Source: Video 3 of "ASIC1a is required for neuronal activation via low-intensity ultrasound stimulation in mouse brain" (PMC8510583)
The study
The authors apply low-intensity ultrasound to the mouse brain and to cultured mouse cortical neurons, and test whether it acts on neurons mechanically and which ion channels might be involved. In culture, a glass micropipette attached to a 1 MHz transducer guides the ultrasound to chosen cells, with its tip about 20 µm above the cell layer.

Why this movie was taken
It is part of the basic calcium-imaging tests, repeating the stimulation with another calcium dye. The cells are a primary culture from neonatal mouse cortex, with no inhibitor mentioned. According to the text the dye is Fluo-4 (brighter when calcium rises), shown here as a single greyscale widefield fluorescence panel. The ultrasound is a continuous wave at 250 mVpp input, a setting said to give both ultrasound pressure and acoustic streaming. A dashed outline of the micropipette tip appears in the picture when the ultrasound is turned on. Frame interval, stimulation length and scale are not stated.

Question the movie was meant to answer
Does the calcium signal in the cultured cells change when the ultrasound is turned on, and if so, when and where?

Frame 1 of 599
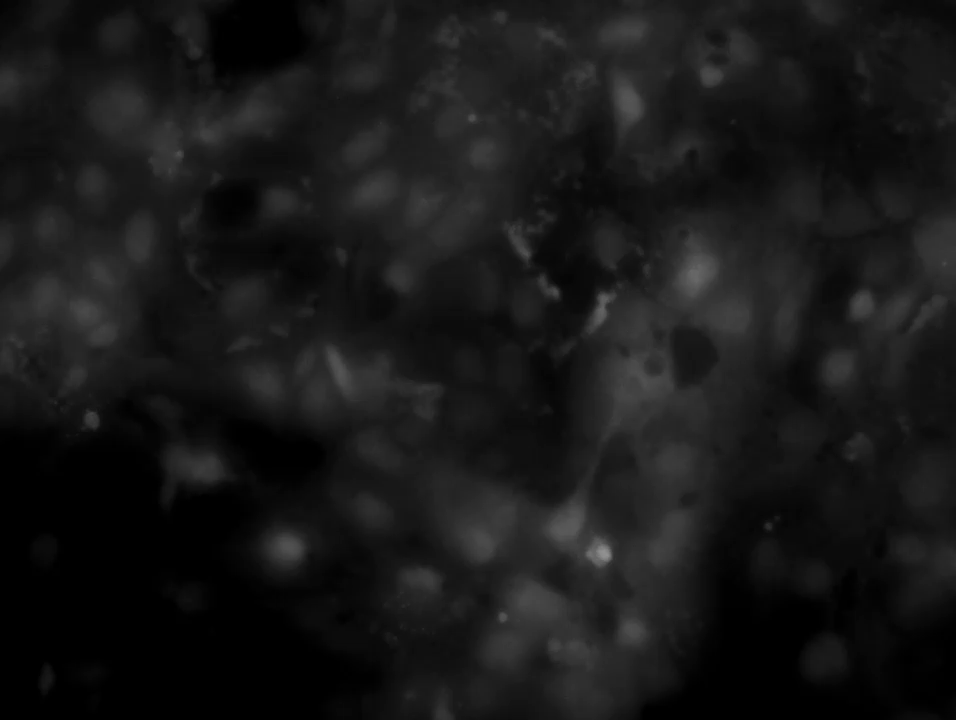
The cultured cortical cells are at rest: no pipette outline is drawn, so the ultrasound is off, and most somata give only a dim Fluo-4 signal, as expected when pumps and exchangers hold cytosolic calcium near 100 nM against millimolar calcium outside. That steep gradient makes calcium a sensitive readout, because even brief channel opening, or release from the endoplasmic reticulum, raises it severalfold.

The cells form a crowded, uneven layer, with somata at several focal depths and cell-poor gaps. One teardrop-shaped soma tapers into a long process, a neuron-like form, while the broad, hazy cells around it could be glia, which usually accompany neurons in neonatal cortical cultures; Fluo-4 does not tell them apart. Beside it, a small, compact, very bright body is probably a rounded, stressed or dying cell, or dye-rich debris. Fluo-4 is not ratiometric, so brightness here mixes calcium with dye loading and cell thickness, and only changes from this baseline will be informative.

The experiment will test whether pressure and streaming beneath the pipette raise calcium. Mechanically gated channels could admit it directly, or depolarise neurons and open voltage-gated calcium channels; spread through synapses or glia could then recruit cells farther away.

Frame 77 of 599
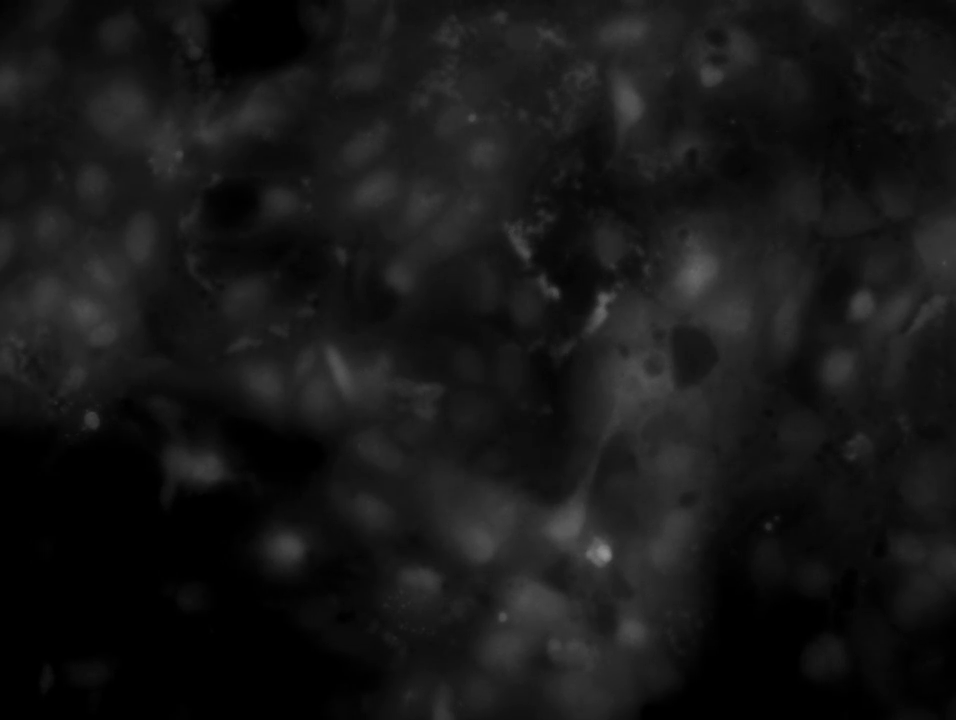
The culture stays at resting calcium, with no pipette outline drawn and so no ultrasound yet. The neuron-like cell and its process, the hazy cells around it and most other somata hold their Fluo-4 signal to within a few per cent, with no synchronous burst or spreading wave. Calcium entry and leak are therefore probably balanced by extrusion and uptake into the endoplasmic reticulum. Sparse action potentials could still go unseen, because single spikes often give only small somatic Fluo-4 signals.

The exceptions lie in or beside the cell-poor area. A rounded, slightly defocused cell at its edge loses about a sixth of its signal, smoothly and fastest at first, while a very dim isolated body fades and another faint one slowly appears. The rounded cell could be clearing calcium from an earlier rise, or leaking dye or leaving focus; no pulse is seen in any of them.

The compact bright body also stays steady, which fits persistent dye or high calcium in a compromised cell better than active signalling. This quiet baseline means that a later abrupt rise shared by many cells would be hard to attribute to ongoing network activity.

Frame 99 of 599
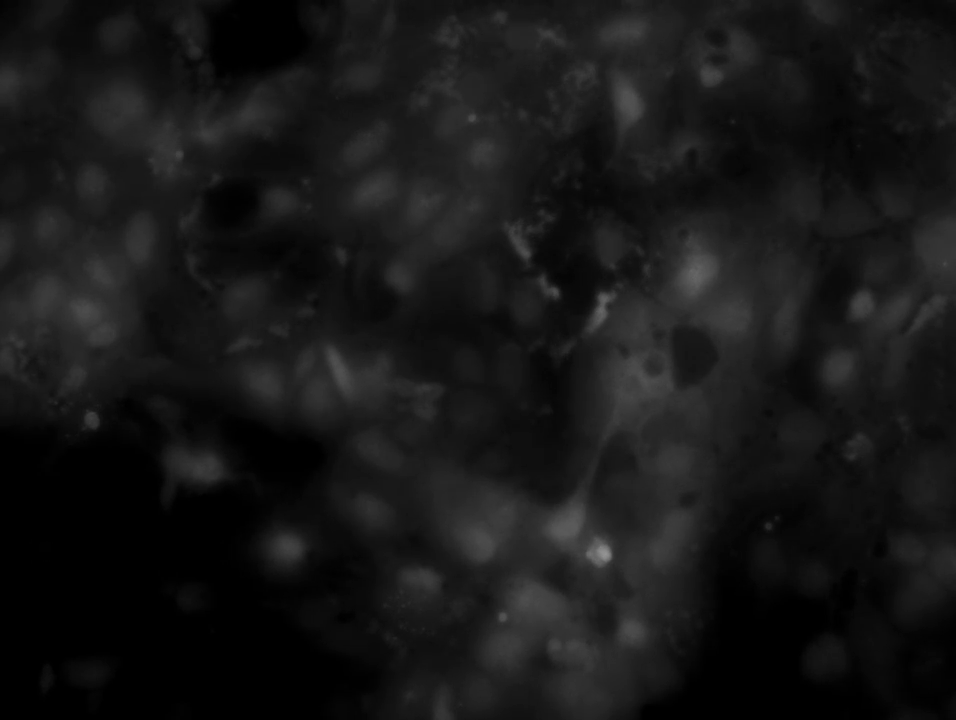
The culture is still at resting calcium, and the absence of a pipette outline means the ultrasound has not started. The neuron-like cell, its process and the surrounding somata keep nearly the same Fluo-4 signal throughout this interval. No cell shows the rapid rise and slower decay of a clear calcium transient, and no wave passes between neighbours.

The longer quiet stretch suggests that the imaging light and dye loading are not themselves driving a widespread calcium response. It also shows no obvious progressive calcium overload, which would appear as a sustained climb in failing cells. The cells' shapes and positions hold as well, so there is no sign yet of flow or pressure displacing the layer. Silence at this sensitivity does not prove that the neurons are not firing, but it leaves a stable reference for judging the response to stimulation.

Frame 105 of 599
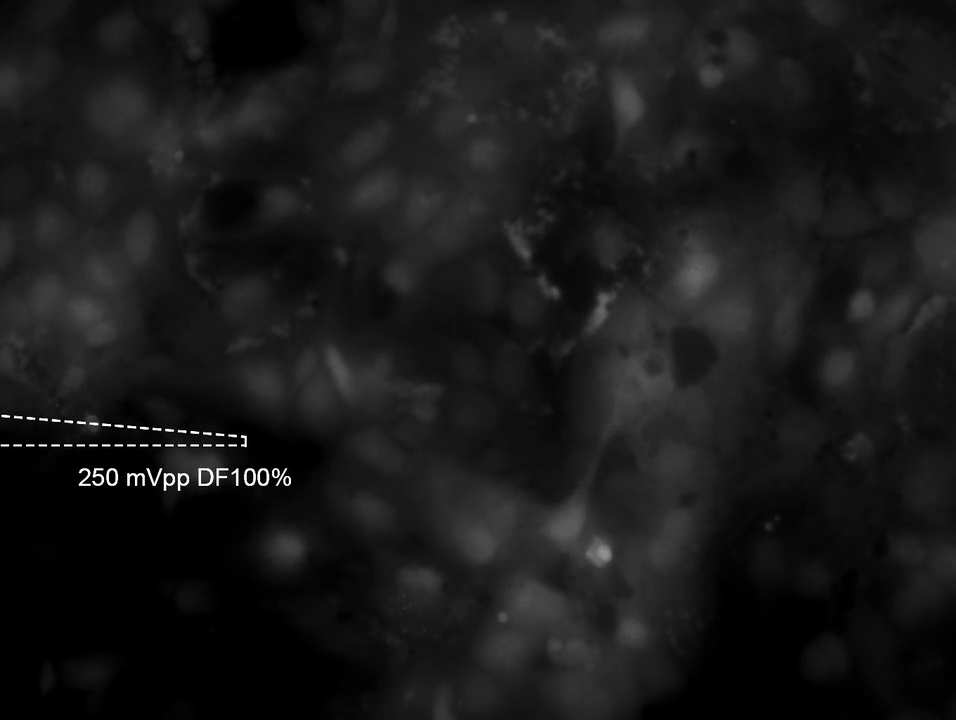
The ultrasound is now on and the cell layer is already being moved, although no neuron has yet raised its calcium. The pipette outline and the 250 mVpp label first appear at frame 100, and "DF100%" (probably duty factor) fits the continuous wave described. From frame 102 loosely attached granules and thin cell edges around the tip shift and stay shifted. Different patches move in different directions, some outward and some drawn toward the tip's axis, while cells far from the tip barely move. This suits acoustic streaming and pressure pulling on weakly anchored material better than a stage or focus jump, and no cell is seen to detach.

The neuron-like cell keeps its resting Fluo-4 signal through frame 105. Only a faint, diffuse lift spreads over the layer from frame 104; it outlines no cell, so it could be calcium in out-of-focus cells or fine processes, or an optical change.

Mechanically gated channels can open within milliseconds, but calcium must accumulate across a whole soma before widefield Fluo-4 reports it, and spikes or release from stores would add delay. The tip lies over the cell-poor area, so the force is visible mainly along its edge.

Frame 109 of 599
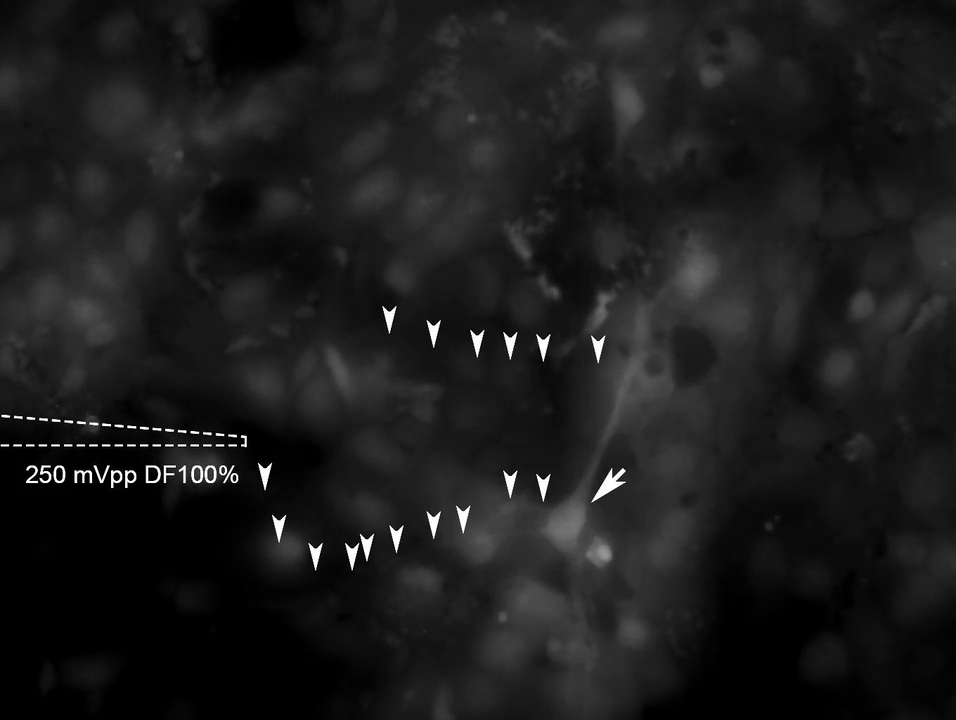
The neuron-like cell is the first cell to give a clear response. Its soma is still at baseline through frame 107, and in the next image, shown as frames 108 and 109, calcium has risen in the soma, the long process and a fainter process on the opposite side. The processes lead: by this image they have gained roughly half of the rise they will show, the soma only about a sixth. In cultured hippocampal pyramidal neurons, depolarisation likewise raises calcium in dendrites before the soma and nucleus (PMC9795003), because thin processes have much membrane for little volume. The pattern therefore suits voltage-gated entry throughout the cell, and does not by itself show that the signal began in a neurite. The unchanged form of the compact body next to it argues against a focus shift.

This soma lies well away from the tip, while other somata show no cell-shaped rise, only the diffuse lift. The authors' arrowheads seem to trace thin neurites, one path running toward the tip; only short stretches near the soma are discernible here. Ultrasound could have excited a neurite in the disturbed part of the layer, with spikes carrying the signal to the soma. Direct stimulation of the soma, or a coincidental spontaneous burst, remains possible.

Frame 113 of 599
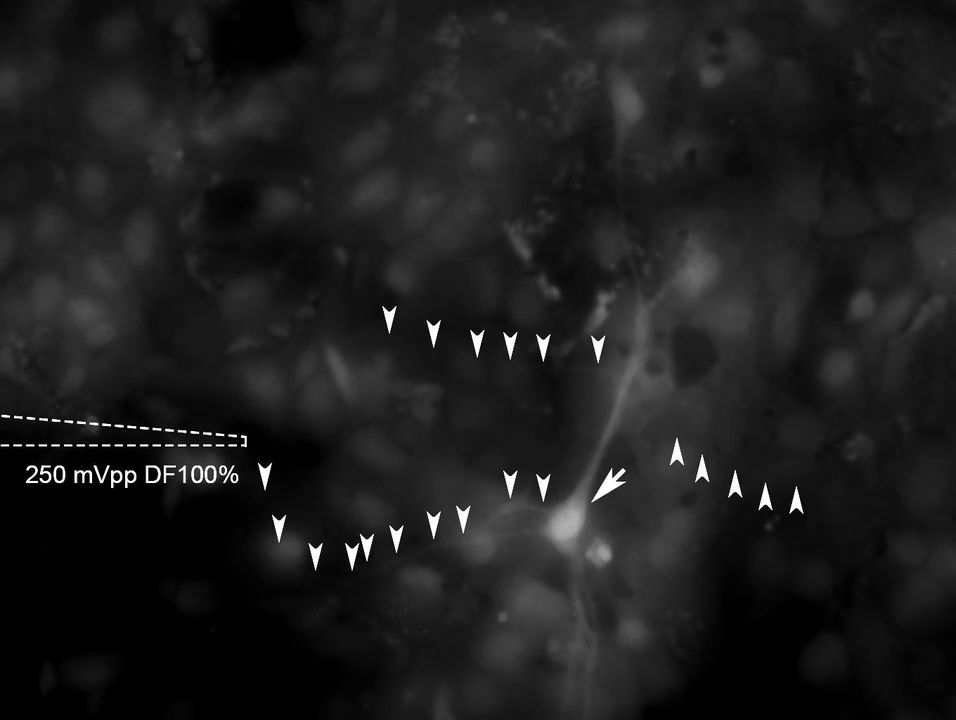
The neuron is still accumulating calcium, and the signal now fills much of its arbor. Soma Fluo-4 climbs in large steps from frame 109 to 112, and frame 113 only repeats the image of 112, so there is no plateau in the soma yet. The thick process, by contrast, has nearly reached its maximum, as expected if entry balances extrusion sooner where there is more membrane per volume. A rise lasting several images suggests continuing entry, probably a spike train opening voltage-gated channels, perhaps amplified by store release.

As calcium rises, two thin neurites leaving the soma toward the pipette side become traceable, along with slender branches opposite the thick process, which itself forks far from the soma. That layout resembles a pyramidal neuron, with an apical dendrite and finer basal processes. The lower thin neurite now reaches the edge of the cell-poor area, in the part of the layer that moved when ultrasound began. The second arrowhead row, on the side away from the tip, marks a path barely above rest.

No adjacent soma shows a comparable rise, so calcium is not visibly spreading cell to cell. Excitation through the disturbed neurite is plausible, but no wavefront travelling toward the soma is resolved.

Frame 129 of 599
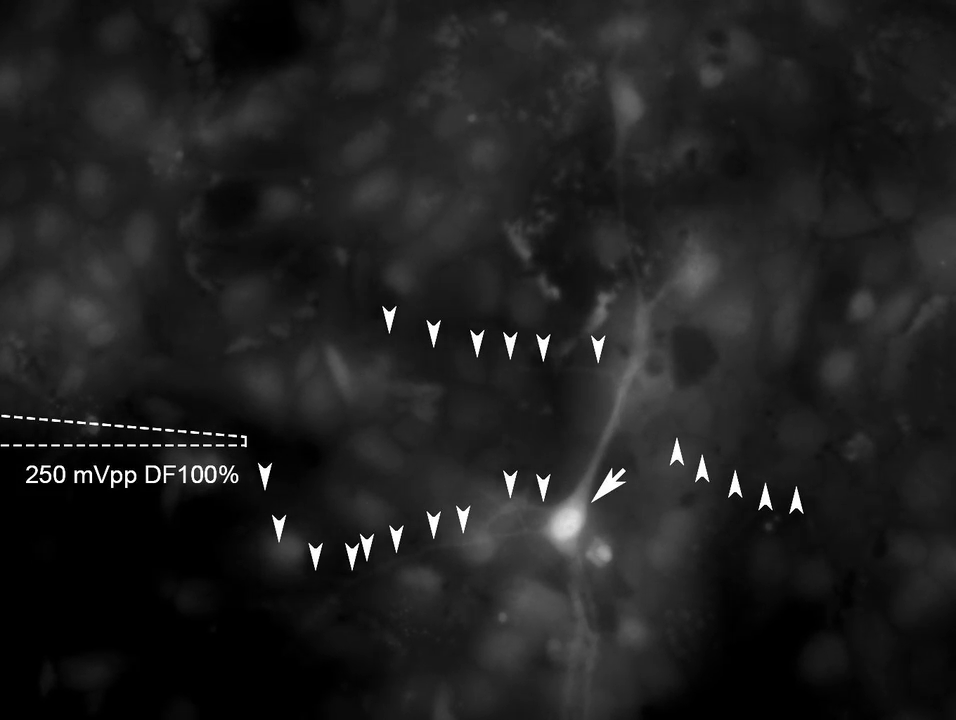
The neuron's calcium response is sustained while the outline stays on, and the later increase is concentrated in the soma. Soma Fluo-4 climbs on to about frame 125 and is nearly flat by frame 129, without saturating the image. The thick process has gained almost nothing since frame 115, and the thin neurites on the pipette side hold their signal. Entry and extrusion are therefore probably balanced in the processes while the larger soma is still filling.

A bright oval core now stands out from the dimmer cytoplasm around it. Core and cytoplasm rose equally at first, but the core's gain is now nearly twice that of the tapered soma ends. This is probably the nucleus, where calcium rises later than in dendrites in cultured neurons (PMC9795003); the soma's greater thickness there and Fluo-4's behaviour in the nucleus can also boost the signal.

No neighbouring soma gives a comparable response. One soma lying against the far part of the thick process brightens by a few per cent, too little to separate its own calcium from that of the dendrite beside it. The diffuse lift across the layer also grows. The displaced material near the tip starts to spring back by frame 128, so the force may already be falling.

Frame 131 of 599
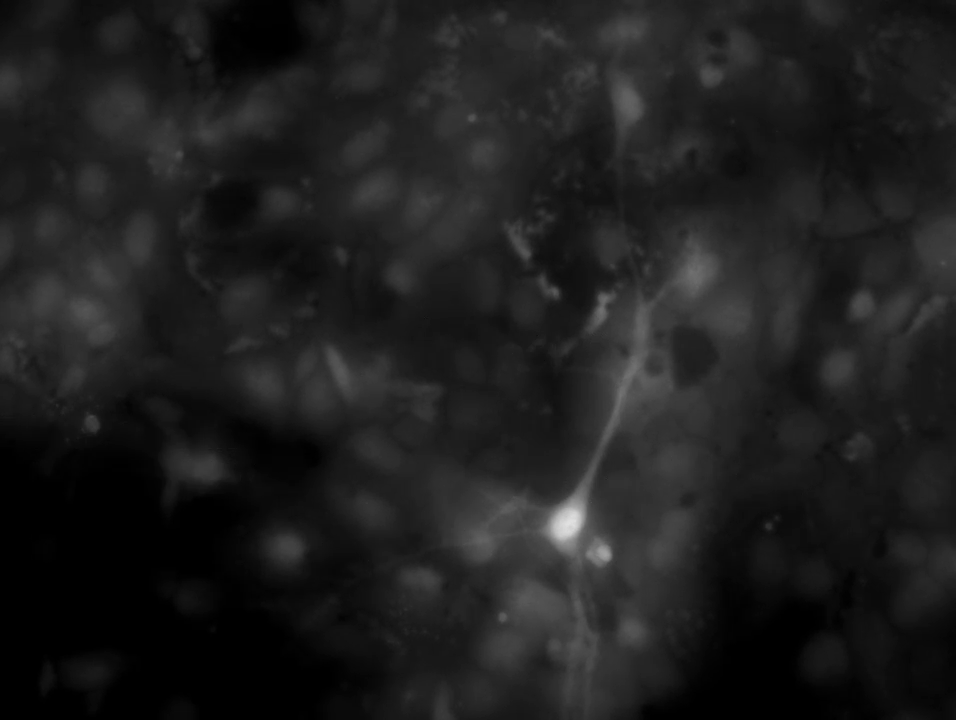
The ultrasound has probably just ended, since the pipette outline and label vanish at frame 130, but the neuron still holds high calcium. Soma Fluo-4 does not change by frame 131, and the thick process and pipette-side neurites stay traceable. Two frames are too few for pumps and exchangers to clear a load built up over about 20 frames, especially with dye and cell proteins buffering it. Lingering firing or store release is also possible, and the decay should help tell these apart.

The material near the tip goes on springing back toward its resting position, which supports the view that the mechanical force has gone. Calcium therefore outlasts the force, so the signal at this point reflects the neuron's own handling of the load and not continued pushing.

No second cell joins. The rounded cell at the edge of the cell-poor area keeps the same signal from frame 129 to 131, and the irregular cell uncovered by the label is only slightly brighter than before stimulation, no more than the diffuse lift over the whole layer. Being near the tip is thus not enough to give a clear calcium response.

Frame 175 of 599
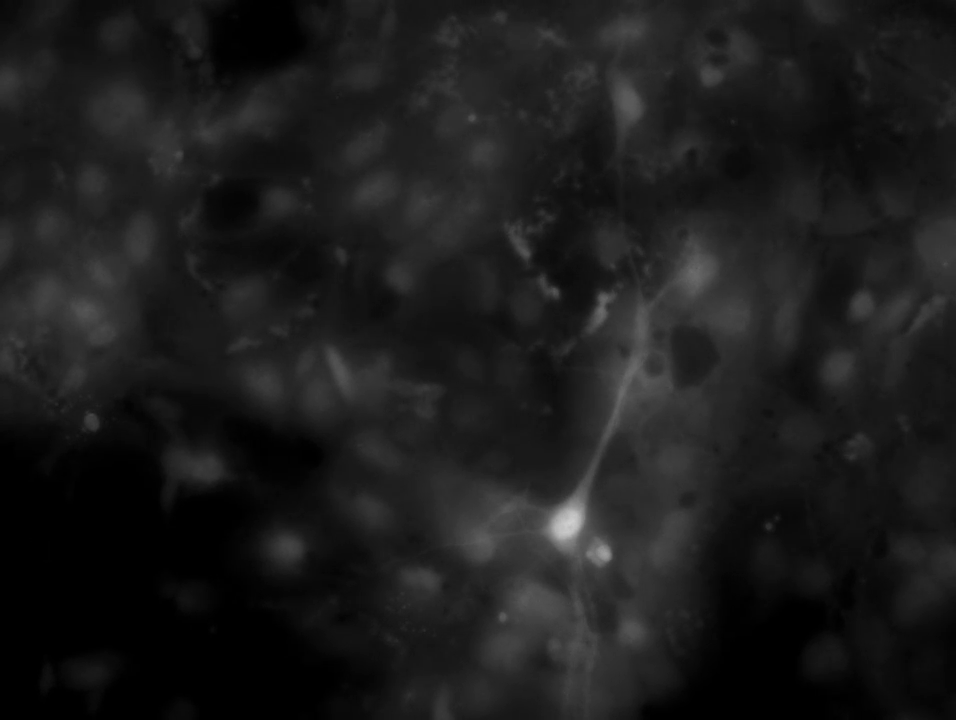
The neuron is recovering slowly, and more than 40 frames after the ultrasound ended its calcium is still well above rest. The soma has given back only about 14% of its Fluo-4 rise by frame 175, with no second rise, and the nuclear core remains the brightest region. The thick process and the processes on the opposite side of the soma lose a similar or slightly larger share, while the pipette-side neurites stay traceable.

The rise took about 15 frames, so this decay is clearly slower. Pumps and exchangers are probably only just outpacing remaining entry or release. Mitochondria that took up calcium during the load often return it gradually, and dye buffering stretches the decay. Residual firing could also contribute, as somatic Fluo-4 would blur individual spikes into a smooth signal.

The granules and thin cell edges that were displaced near the tip creep most of the way back, as an elastic, still attached layer would. Their recoil runs its course while the neuron's calcium stays high, so lasting deformation does not explain the slow decay. Other somata show no transient of their own, and the neuron's intact shape argues against rupture.

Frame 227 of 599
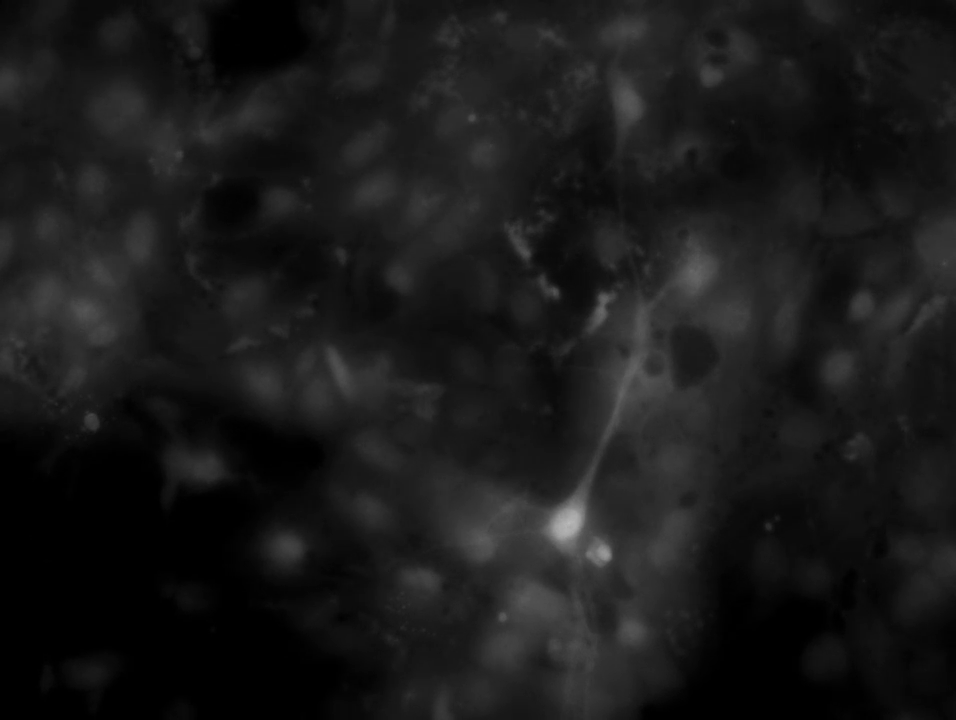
The neuron is now clearing its calcium load, with soma and processes falling together. The soma gives up its Fluo-4 signal gradually and without a rebound from frame 175 to 227, keeping about 70% of its rise. The thick process keeps roughly the same share, and the branches opposite it somewhat less. The thin pipette-side neurites lose contrast and their far ends become hard to trace, but near the soma they are still visible.

Only a modest lead for the fine branches is therefore seen. A high surface-to-volume ratio favours them, because plasma-membrane pumps and sodium-calcium exchangers have less cytoplasm to clear. That they stay so close to the soma suggests a process shared by the whole cell, such as slow mitochondrial return, weak continuing entry or dye buffering. The smooth decline makes strong renewed firing less likely, though sparse spikes could be hidden.

Other cells also dim, by about 7% against 12% for the soma, as the diffuse lift across the layer fades. Part of the loss is thus not specific to this neuron. No neighbouring soma shows a new transient, so the neuron's response has still not visibly recruited the network.

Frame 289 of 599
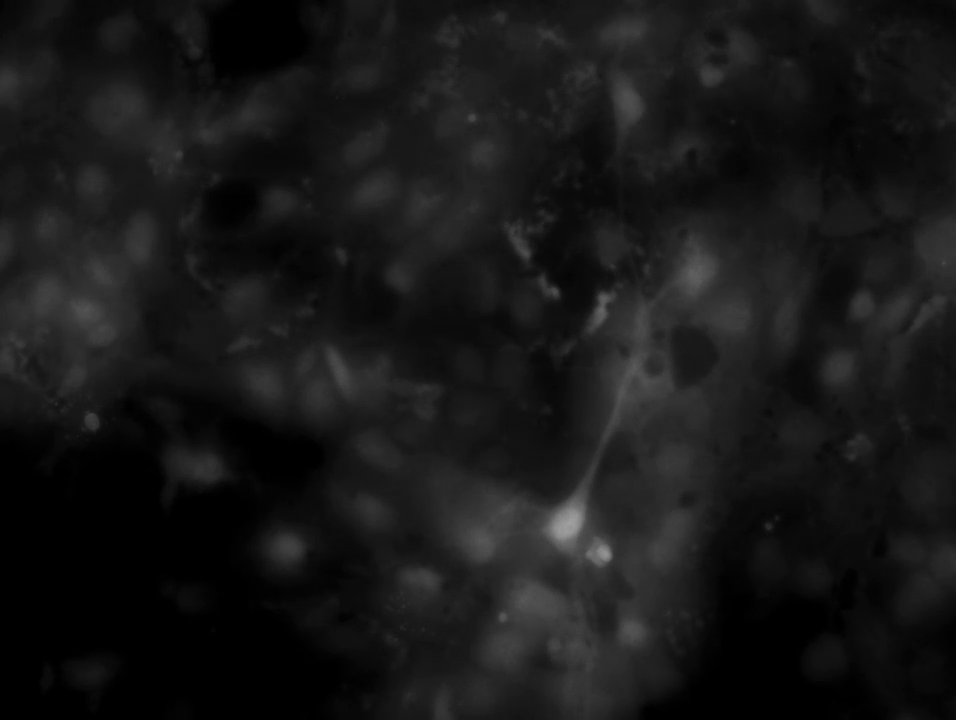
The neuron continues to bring its calcium back toward rest, now in a slow tail. The soma's Fluo-4 falls smoothly from frame 227 to 289 and still holds about half of its rise. The thick process and the opposite branches keep a little less, and the pipette-side neurites are faint but not gone near the soma. Soma and processes therefore still drain at similar rates.

The oval core keeps its contrast with the surrounding cytoplasm even as both dim. In hippocampal neurons calcium crosses the nuclear envelope in either direction without a measurable delay (PMC1950097), so calcium trapped in a nucleus is an unlikely reason for so long a difference. The greater thickness of the soma there, or brighter dye in the nucleus, probably accounts for much of it.

The other cells keep dimming slowly, by about 7% against 12% for the soma, so some of the neuron's loss may be bleaching, dye loss or focus drift. No second transient appears in this cell or its neighbours. The continuing fall suggests that membrane integrity and calcium extrusion survived the ultrasound, and argues against a growing calcium overload.

